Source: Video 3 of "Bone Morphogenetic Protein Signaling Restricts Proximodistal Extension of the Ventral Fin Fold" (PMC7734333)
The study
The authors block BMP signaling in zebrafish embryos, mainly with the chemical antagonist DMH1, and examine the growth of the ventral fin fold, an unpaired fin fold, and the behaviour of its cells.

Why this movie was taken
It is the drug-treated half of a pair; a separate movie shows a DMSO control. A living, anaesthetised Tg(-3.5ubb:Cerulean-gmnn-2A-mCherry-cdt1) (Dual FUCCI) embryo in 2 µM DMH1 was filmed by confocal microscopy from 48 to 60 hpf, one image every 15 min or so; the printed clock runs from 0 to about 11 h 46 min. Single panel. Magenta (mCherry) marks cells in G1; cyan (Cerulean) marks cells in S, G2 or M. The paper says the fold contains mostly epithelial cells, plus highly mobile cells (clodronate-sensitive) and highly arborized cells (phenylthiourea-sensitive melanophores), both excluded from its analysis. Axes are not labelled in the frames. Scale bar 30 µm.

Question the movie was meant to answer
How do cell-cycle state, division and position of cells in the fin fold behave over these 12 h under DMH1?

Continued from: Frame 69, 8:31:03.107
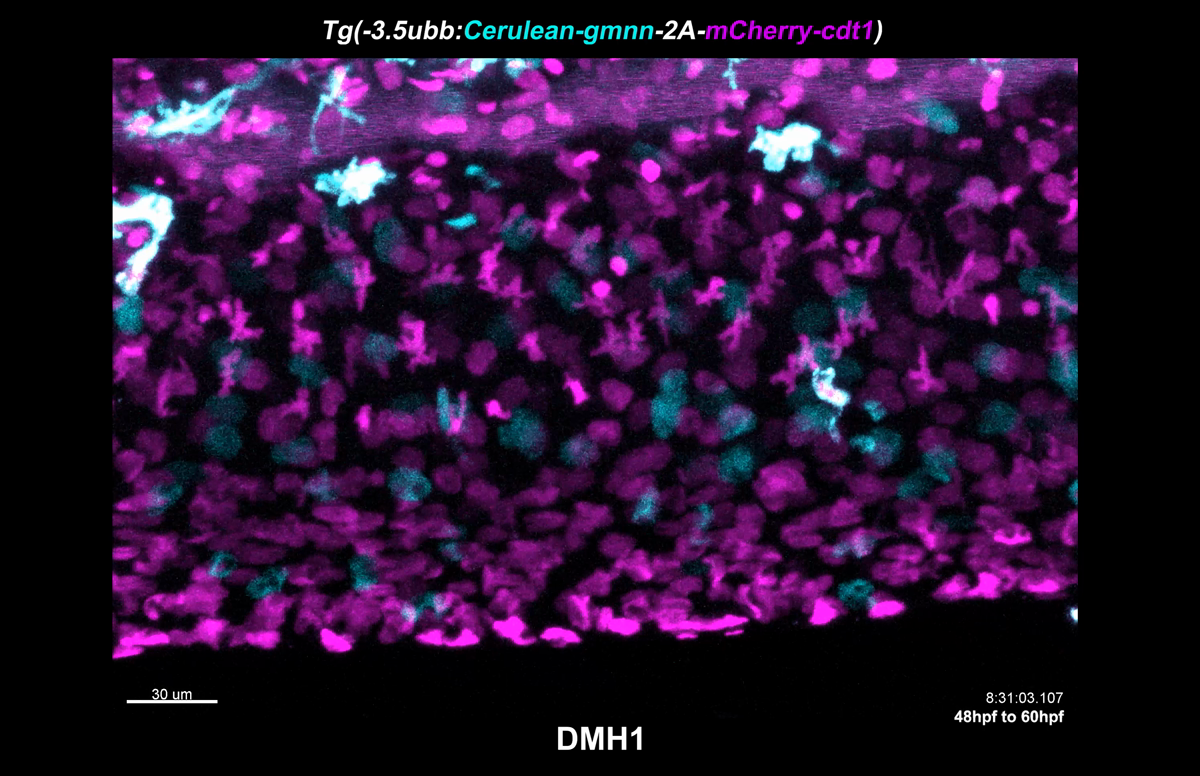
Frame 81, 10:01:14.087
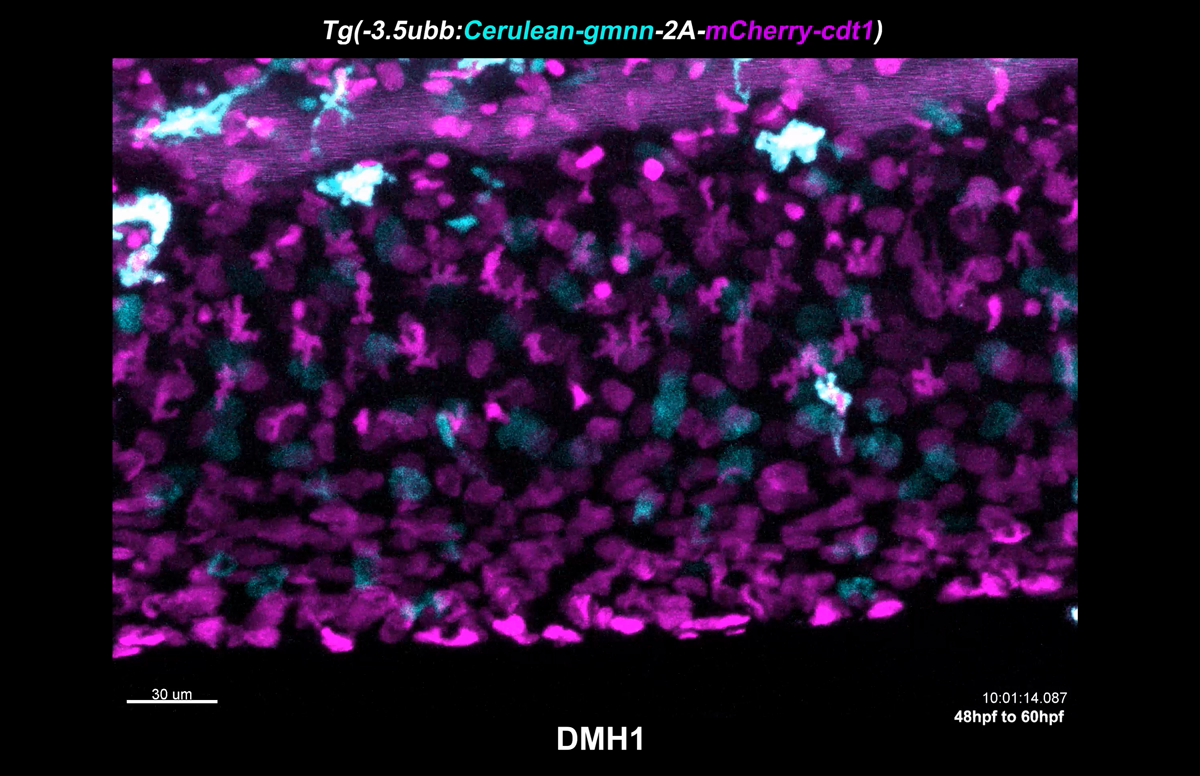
The epithelium is quieter but not silent under DMH1: most geminin-positive nuclei hold their signal and position for another 90 min, as expected for cells in a long S/G2. The cell that dispersed by 8:15 stays a faint cloud until about 9:15, and a small compact geminin-positive body appears beside its site at 9:30. Only one such body is in view, so this is a probable division rather than a certain one. At 10:00 a mid-fold nucleus close to the slender cell abruptly loses its compact signal and leaves a faint halo around an overlapping nucleus, probably another mitotic entry.

The two small geminin-bright bodies near the doubly bright cell fade gradually, to roughly half to two-thirds of their brightness. This favours daughters losing geminin as they enter G1 over shed material, though the decline is slower than in earlier pairs and neither turns visibly Cdt1-positive.

The doubly bright cell becomes narrower and keeps a tail toward the margin. The slender geminin-positive cell slows to about 7 µm in this interval and holds a faint, thin process toward the margin, so its movement is probably intermittent. Branched Cdt1-positive cells reshape their arms while their bodies stay put, which fits anchored mesenchyme or resident phagocytes probing locally. The Cdt1-positive margin row does not advance.

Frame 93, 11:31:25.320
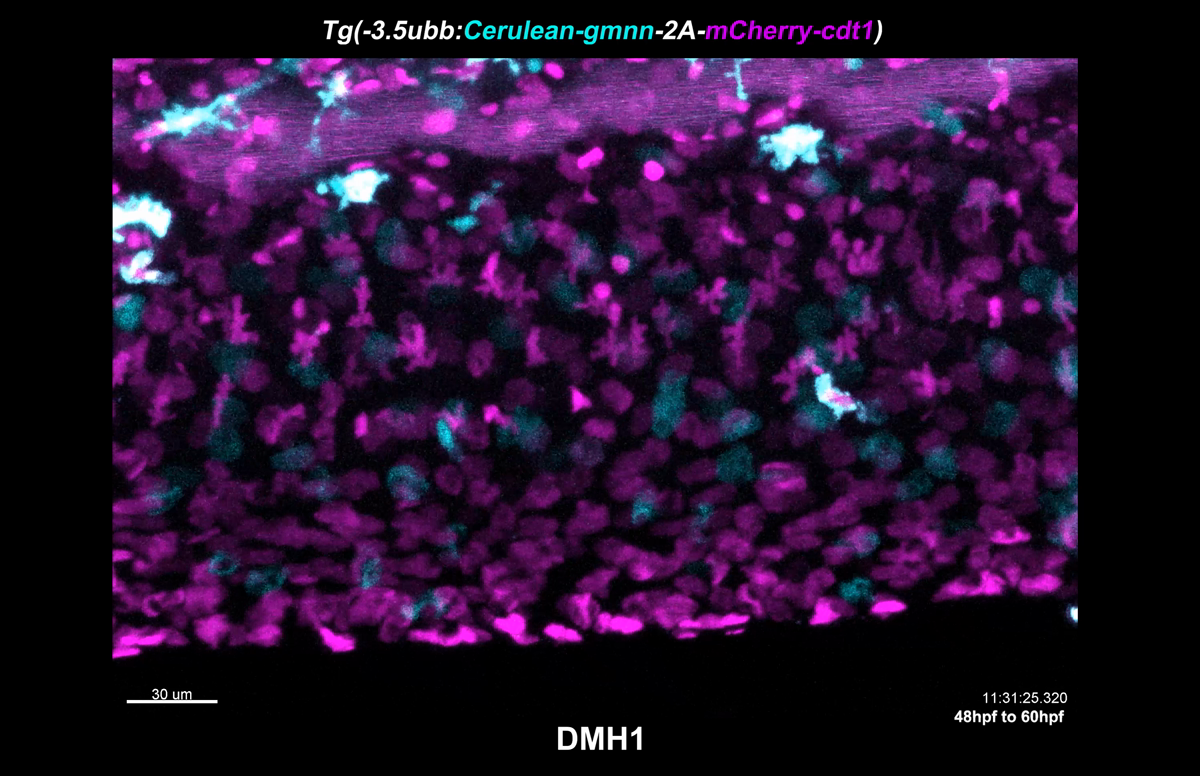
Under DMH1 the epithelium stays quiet, with most geminin-positive nuclei holding their signal and place, as expected in a long S/G2. The mid-fold cell that dispersed at 10:00 remains a faint halo through 11:31, already 90 min and longer than most dispersals seen here. It may be a slow or stalled mitosis, or its daughters may be too dim to see or hidden by the overlapping nucleus. The broad geminin-positive nucleus beside it keeps its signal.

The non-epithelial cells again do most of the reshaping. The doubly bright cell pulls in its marginward tail by about 10:46, then spreads a short foot sideways while its body stays put, so it is probably probing rather than migrating. The slender geminin-positive cell barely advances, keeps its thin process until about 11:15, then loses it and becomes compact, still geminin-positive. Its lasting signal again argues against a newborn daughter. At 11:00 a broad cell carrying both signals comes into view near the margin at the edge of the field; its sudden arrival fits a mobile or arborized cell better than an epithelial one. A melanophore beside the trunk rounds up slightly and pushes out a small knob.

The margin row remains Cdt1-positive, with no clear advance. Cycling nuclei still lie mainly inside the fold, without visible edge growth here; whether this differs from normal needs the DMSO control.

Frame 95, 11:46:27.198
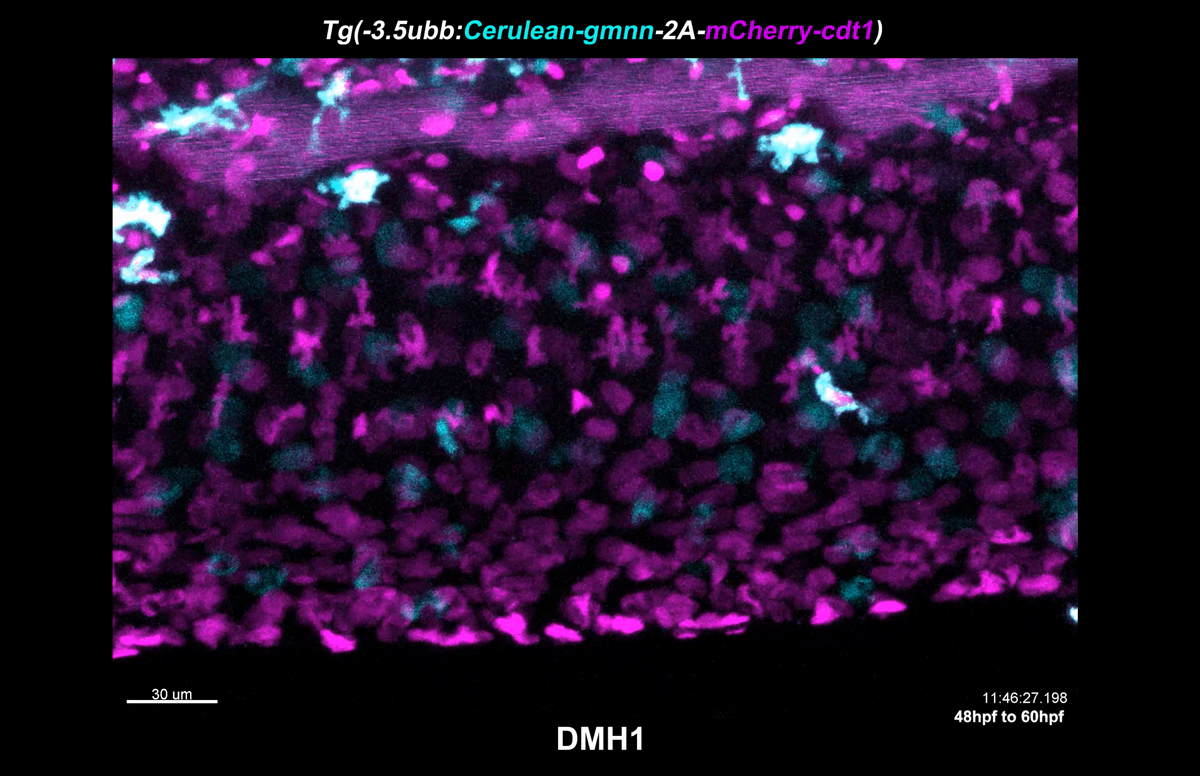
Little changes in the epithelium over this last 15 min, and most geminin-positive nuclei keep their signal and place, as expected in S/G2. The exception is the mid-fold cell dispersed since 10:00: its halo now holds one small, compact geminin-positive body. This may be a daughter nucleus re-forming, about 105 min after dispersal against 45 to 60 min for most earlier cells, but no sister is visible and the movie ends before it can fade.

The non-epithelial cells still remodel. The doubly bright cell swings its short foot from sideways to marginward and thins it while its Cdt1-positive core stays put, which supports probing by a phagocyte or pigment cell rather than migration. The slender geminin-positive cell bends slightly without travelling. A few branched Cdt1-positive cells redraw their arms around stationary bodies.

The margin row ends Cdt1-positive and in place. Over the 12 h, fold cells still entered and completed mitosis under DMH1, mostly inside the fold and more visibly in the first half, without clear edge advance. The late lull could reflect development, the drug, imaging or small numbers; both reporters also dim through the movie, so late clouds are harder to see. Only the DMSO control can help separate these.

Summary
The ventral fin fold is a bilayered epidermis folded on itself, and its epithelium can supply cells through division while mesenchyme-like cells, phagocytes and pigment cells share the fold. Epithelial nuclei are Cdt1-positive in G1 and geminin-positive in S/G2/M. Under DMH1 most stayed in G1, with about 50 geminin-positive nuclei or cells in view throughout. Nuclear geminin repeatedly spread through a cell, probably at envelope breakdown, reappeared mostly 45-60 min later in two compact bodies and faded over the next 60-90 min, as expected when APC/C destroys it. About sixteen probable divisions finished by 5:30, in bouts at 0:15-1:00, 1:45-2:45 and 4:45-5:15, against at most four later (6:15, 7:45, 9:30 and perhaps 11:46), three of these with only one daughter seen. Meanwhile, branched Cdt1-positive cells reshaped around nearly stationary bodies, a few slender cells travelled, and melanophores became more compact. The marginal row stayed Cdt1-positive, and the edge kept its distance from the trunk to within about 2 µm.

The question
Partly answered. Under DMH1, fold cells still cycled and completed mitosis, while marginal-row nuclei stayed in G1. One nucleus just inside the margin lost most of its Cdt1 between 2:30 and 4:00 and stayed geminin-positive, so S-phase entry reaches close to the edge. Most epithelial nuclei barely moved, with no obvious streaming toward the margin. In the companion DMSO movie, the edge does not advance either, and dispersal lasts a similar 45-75 min; fewer nuclei are geminin-positive (roughly 10-25) and I saw about four divisions, one just inside the margin. Absent edge advance and mitotic duration therefore show no drug effect here. The larger cycling pool under DMH1 is one embryo against one, with different brightness and perhaps different fold regions, so it needs counts across embryos. Sampling every 15 min, overlapping cells and dimming reporters hide lineages, and Cdt1 recovery in daughters was not followed.

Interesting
First, divisions become rare after 5:30 while the geminin-positive pool stays the same size, and several mid-fold cells never divide; one large, elongated signal lasts from 0:00 to 11:46. This could mean long S/G2, G2 arrest or endoreplication in superficial cells. The persistence is fairly certain, its cause is not; two stacked nuclei are possible, and dimming may hide late mitoses. EdU pulses, DNA-content measurements and layer markers, with and without DMH1, would separate these.

Second, many branched Cdt1-positive cells keep reshaping their arms at a roughly constant distance from the trunk. They may be fin mesenchyme, or resident phagocytes. I am confident of the stationary bodies, but unsure of identity. Mesenchyme and macrophage reporters, plus clodronate, could decide.

Third, a small cell near the trunk lost Cdt1 between 2:15 and 2:45, kept geminin, and glided almost 60 µm marginward between 4:00 and 8:30 before stalling. It may have entered S phase and then migrated while cycling; moderately likely, since overlap or autofluorescence is possible and it passes a new daughter at 5:15-6:00. A leukocyte reporter combined with FUCCI and faster imaging would test it.

